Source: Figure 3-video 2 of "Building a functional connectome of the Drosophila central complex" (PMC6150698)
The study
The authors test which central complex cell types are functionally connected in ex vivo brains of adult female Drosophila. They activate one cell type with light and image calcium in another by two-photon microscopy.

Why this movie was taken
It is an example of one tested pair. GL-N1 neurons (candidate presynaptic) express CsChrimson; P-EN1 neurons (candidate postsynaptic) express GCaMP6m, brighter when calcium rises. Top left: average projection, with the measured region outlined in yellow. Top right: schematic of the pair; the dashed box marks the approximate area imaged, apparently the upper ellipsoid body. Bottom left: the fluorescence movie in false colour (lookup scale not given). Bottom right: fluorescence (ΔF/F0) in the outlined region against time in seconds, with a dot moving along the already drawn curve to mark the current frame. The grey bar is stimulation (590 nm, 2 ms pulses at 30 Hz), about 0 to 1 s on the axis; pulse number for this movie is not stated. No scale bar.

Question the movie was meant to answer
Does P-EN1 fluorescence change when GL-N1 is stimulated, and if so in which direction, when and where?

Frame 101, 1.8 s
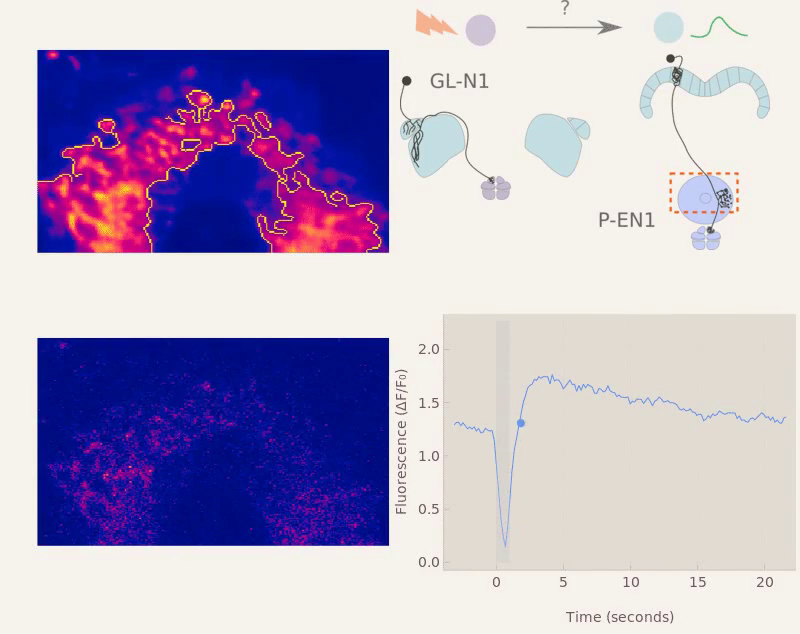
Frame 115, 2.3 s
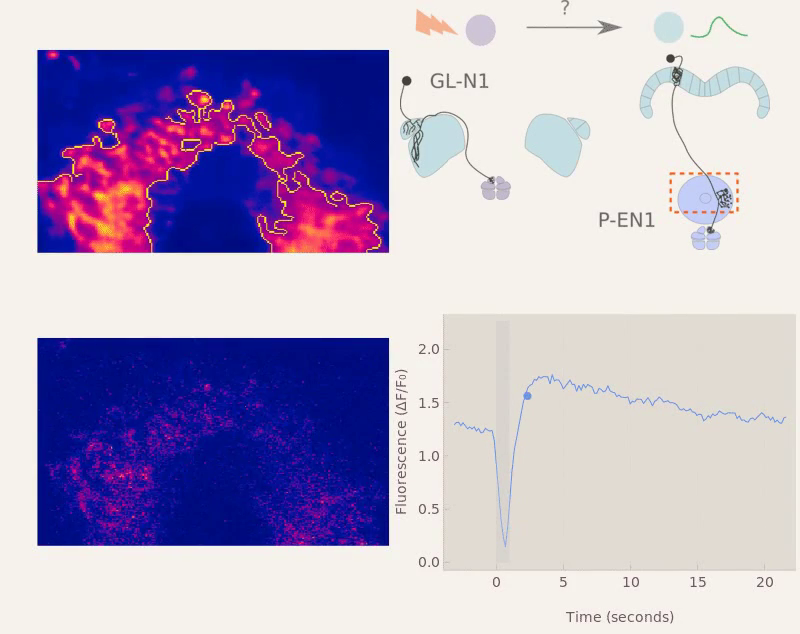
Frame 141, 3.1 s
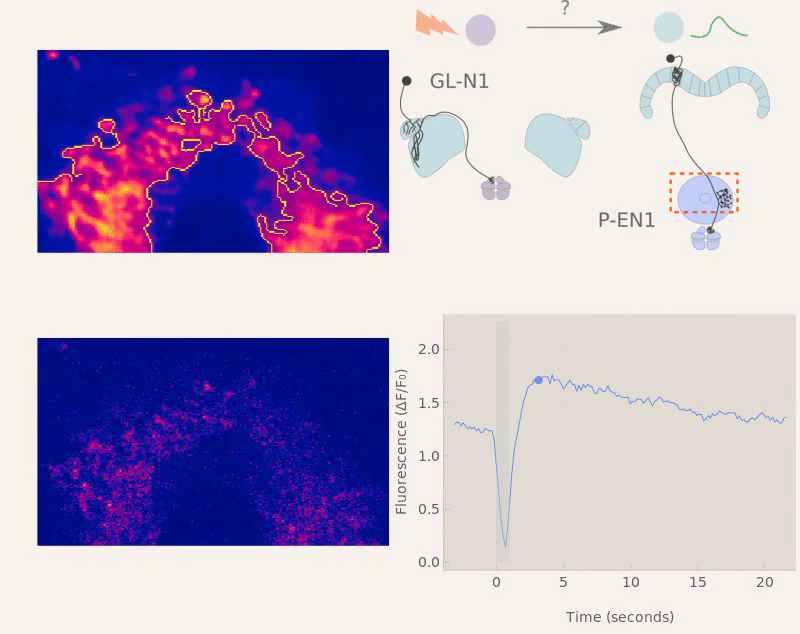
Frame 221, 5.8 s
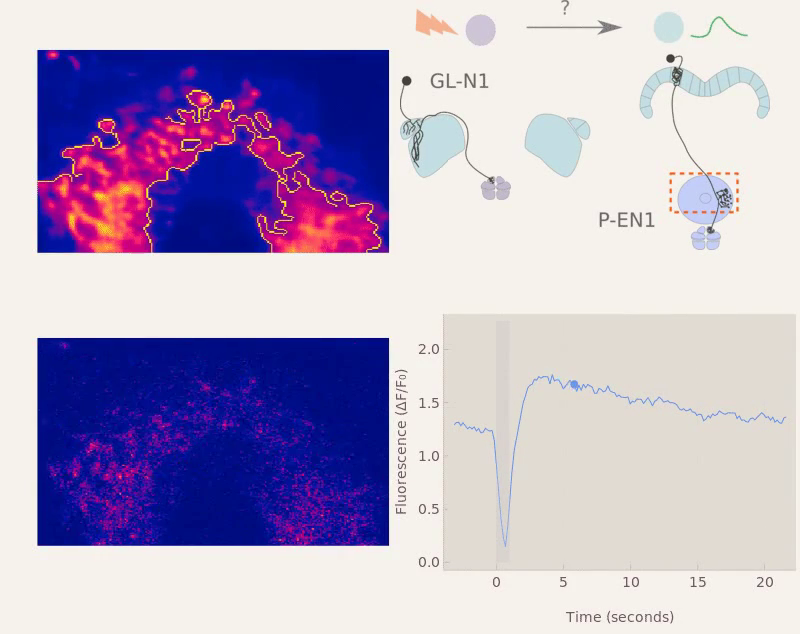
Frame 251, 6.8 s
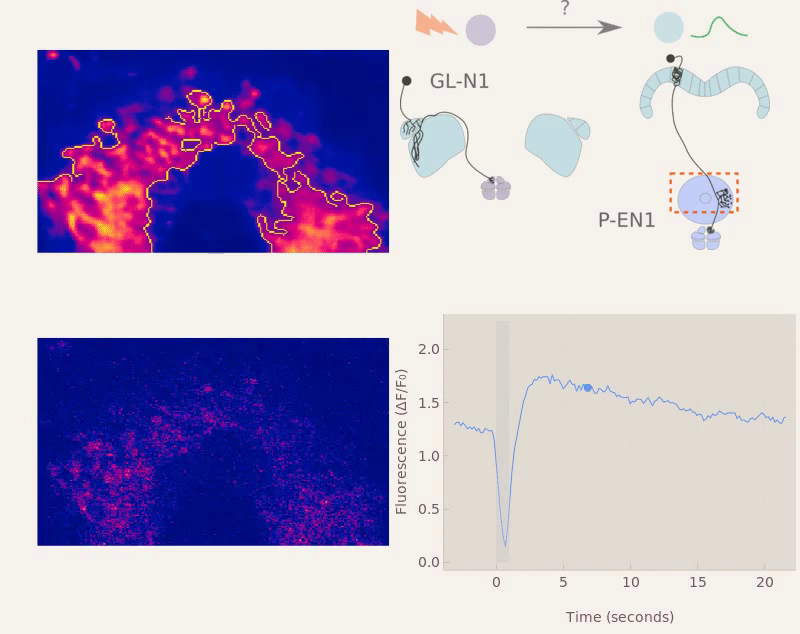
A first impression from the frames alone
P-EN1 calcium stays above rest for over ten seconds after about one second of GL-N1-evoked suppression. Seen: after a trough near 0.15 ΔF/F0, the pooled signal passes the pre-light level (about 1.25) by about 1.8 s, reaches about 1.75 near 4 s, is still about 1.53 at 12.4 s and is 1.38 at 15 s. By the conventional ΔF/F0 definition the peak is about 20-25% above resting fluorescence. Established: GCaMP6m decay alone would not keep signal raised this long. Inference: P-EN1 firing or calcium entry stays elevated for seconds, so GL-N1 would leave a lasting excitable state as well as a pause. Candidates are reduced pump or calcium-activated potassium currents after silence, recurrent P-EN/E-PG excitation, or GL-N1 fatigue that lifts tonic inhibition. Only one trace is shown, and the baseline was drifting slowly.

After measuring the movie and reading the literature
Compass neurons overshoot for seconds after being silenced
After a brief light-driven pause imposed by an inhibitory input, fly compass neurons (P-EN1) in this one recording glowed about 20% brighter than before for several seconds, and the source paper plots a similar overshoot in about 5 of 9 flies without discussing it for this pair.

P-EN neurons help turn the fly's heading signal, and GL-N1 is an inhibitory input reaching them in the noduli. In this ex vivo recording, driving GL-N1 almost abolishes P-EN1 calcium, which then returns to more than it was before.

What decides the cause was not available: no CsChrimson-negative brain, voltage recording, GL-N1 calcium or single repeats for this pair. The mechanism is therefore inferred.

The overshoot is real. The curve goes from about 1.25 to 0.15, then to about 1.74 at 3-4 s, and is still 1.48 at 12-14 s. Using the paper's ΔF/F0 definition, fluorescence is about 21% above rest at 3-5 s and 10% at 12-14 s. After 14 s only 4-6% remains, within drift. Arbor pixels follow the curve (r = 0.98); 8/8 sectors and 104/104 blocks rise at 3-6 s, without image shift. The drive was probably about 0.67 s: the same trace appears in Figure 4-supplement 5 with a 20-pulse bar.

It repeats, within limits. In that panel 5 of 9 flies clearly overshoot, 3 of 3 LexA>GCaMP and 2 of 6 Gal4>GCaMP (my reading). Four do not: two near-silent, one marginal, one slowly recovering. The two Gal4 overshooters relax within 5-6 s; only three flies, all of one genotype, clearly stay high to 9 s. Persistence beyond ten seconds rests on this one fly. Mean pharmacology traces also end above their start, but for P-EN1 the error bands overlap.

Slow indicator decay did not make the rise: the same arbors dim with a time constant below 0.5 s and video 1 decays in about 1.1 s, against 11-14 s here, although that last value depends on the assumed plateau. Light alone is unlikely, since near-silent flies stay flat and Δ7-driven P-EN1 does not overshoot, but both controls are weak.

The best account is post-inhibitory rebound. P-ENs are known to fire rebound spikes when hyperpolarizing current ends (PMC5440168). What would stretch it to many seconds is untested: recurrent P-EN1/P-EN2/E-PG excitation, pump or potassium currents, GL-N1 fatigue, or indicator buffering. Rebound size does not follow suppression depth in the nine flies, which weighs against a simple depth rule. The falling pre-light baseline may be carry-over from an earlier repeat, also untested.

Novelty is low. The source paper plots this trace and its siblings, and its Discussion mentions post-stimulation rebounds in some cell types, without naming this pair. PFNa neurons show calcium spikes during hyperpolarization (PMC10705278), a different timing. What remains is the quantified tail past 9 s in one fly.

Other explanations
1. Recurrent excitation sets the duration (P-EN1 to P-EN2, E-PG loops). For: strong P-EN1 to P-EN2 link in the paper; P-EN2 also overshoots. Against: no test here isolates it. About 0.35 as main cause of the tail; compatible with rebound as the trigger.
2. GL-N1 fatigue or depression lifting tonic inhibition. For: a slowly recovering higher level fits; picrotoxin usually raises baselines (legend). Against: overshoot remains in picrotoxin, but the block was incomplete, so this is weak. GL-N1 calcium not available. About 0.2.
3. Drift, focus, bleaching or motion. Against: time-locked, all sectors, no shift, 5 of 9 flies. About 0.03 for 3-14 s; not excluded after 14 s.
4. Light artefact or direct light response. Against: two near-silent flies stay flat and Delta7 to P-EN1 shows no overshoot. Both are weak controls: silent flies may be unable to respond, and Delta7 excites P-EN1. No CsChrimson-negative data. About 0.05.
5. Slow indicator decay or buffering. Against: same-cell fall tau below 0.5 s, though that fall is not a pure exponential and nears the F0 floor. Cannot create the rise; could stretch the LexA tails. About 0.07.
6. Carry-over between the four repeats of a run: the trace ends at 1.35 and starts at 1.31, both falling. Untested; it would alter true rest, not remove the overshoot.

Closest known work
Nearest: PMC6150698 (source, opened): same pair and same trace plotted with other flies; overshoot not discussed for this pair.
PMC5440168 (Turner-Evans 2017, passages opened): patch recordings of P-ENs; offset of hyperpolarizing current often caused rebound spiking. Same cell class and kind of effect; differs in current injection and voltage readout; no seconds-long calcium tail in the passages read.
PMC10705278 (2023 preprint, passages opened): PFNa neurons fire T-type calcium spikes when hyperpolarized. Related noduli columnar class, but calcium rises during hyperpolarization; P-EN1 calcium falls during and overshoots after.
PMC9477501 (connectome, passages opened): GLNO provides input to PEN; LNO types likely inhibitory; nothing on rebound in the passages read.
PMC7793622 (abstract only): LAL-noduli input to ventral P-FNs.
Left as new: only the size and time course of the tail beyond 9 s, in one fly.

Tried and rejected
Drift, focus and pattern change tested by registration, spatial correlation and block counts: rejected for 3-14 s, not for later. Sector restriction: overshoot is in every sector. Display ratios rejected as a measure because the pane is clipped at black; dark-background test uninformative for the same reason. Indicator decay tested against the same-cell fall and video 1: rejected as source of the rise. A stretched time axis (trace 24.7 s; Methods say about 16 s per repeat) was checked against wiggles shared with Fig 4-supp 5: spacing agrees up to about 8 s, so no stretch relative to the figure; the 24.7 versus 16 s mismatch itself is unexplained. Searches for a published P-EN calcium rebound after GL-N1/GLNO drive found none beyond the source. Not run: CsChrimson-negative comparison, dose dependence of overshoot, GL-N1 calcium and raw single repeats, because the data were not available.

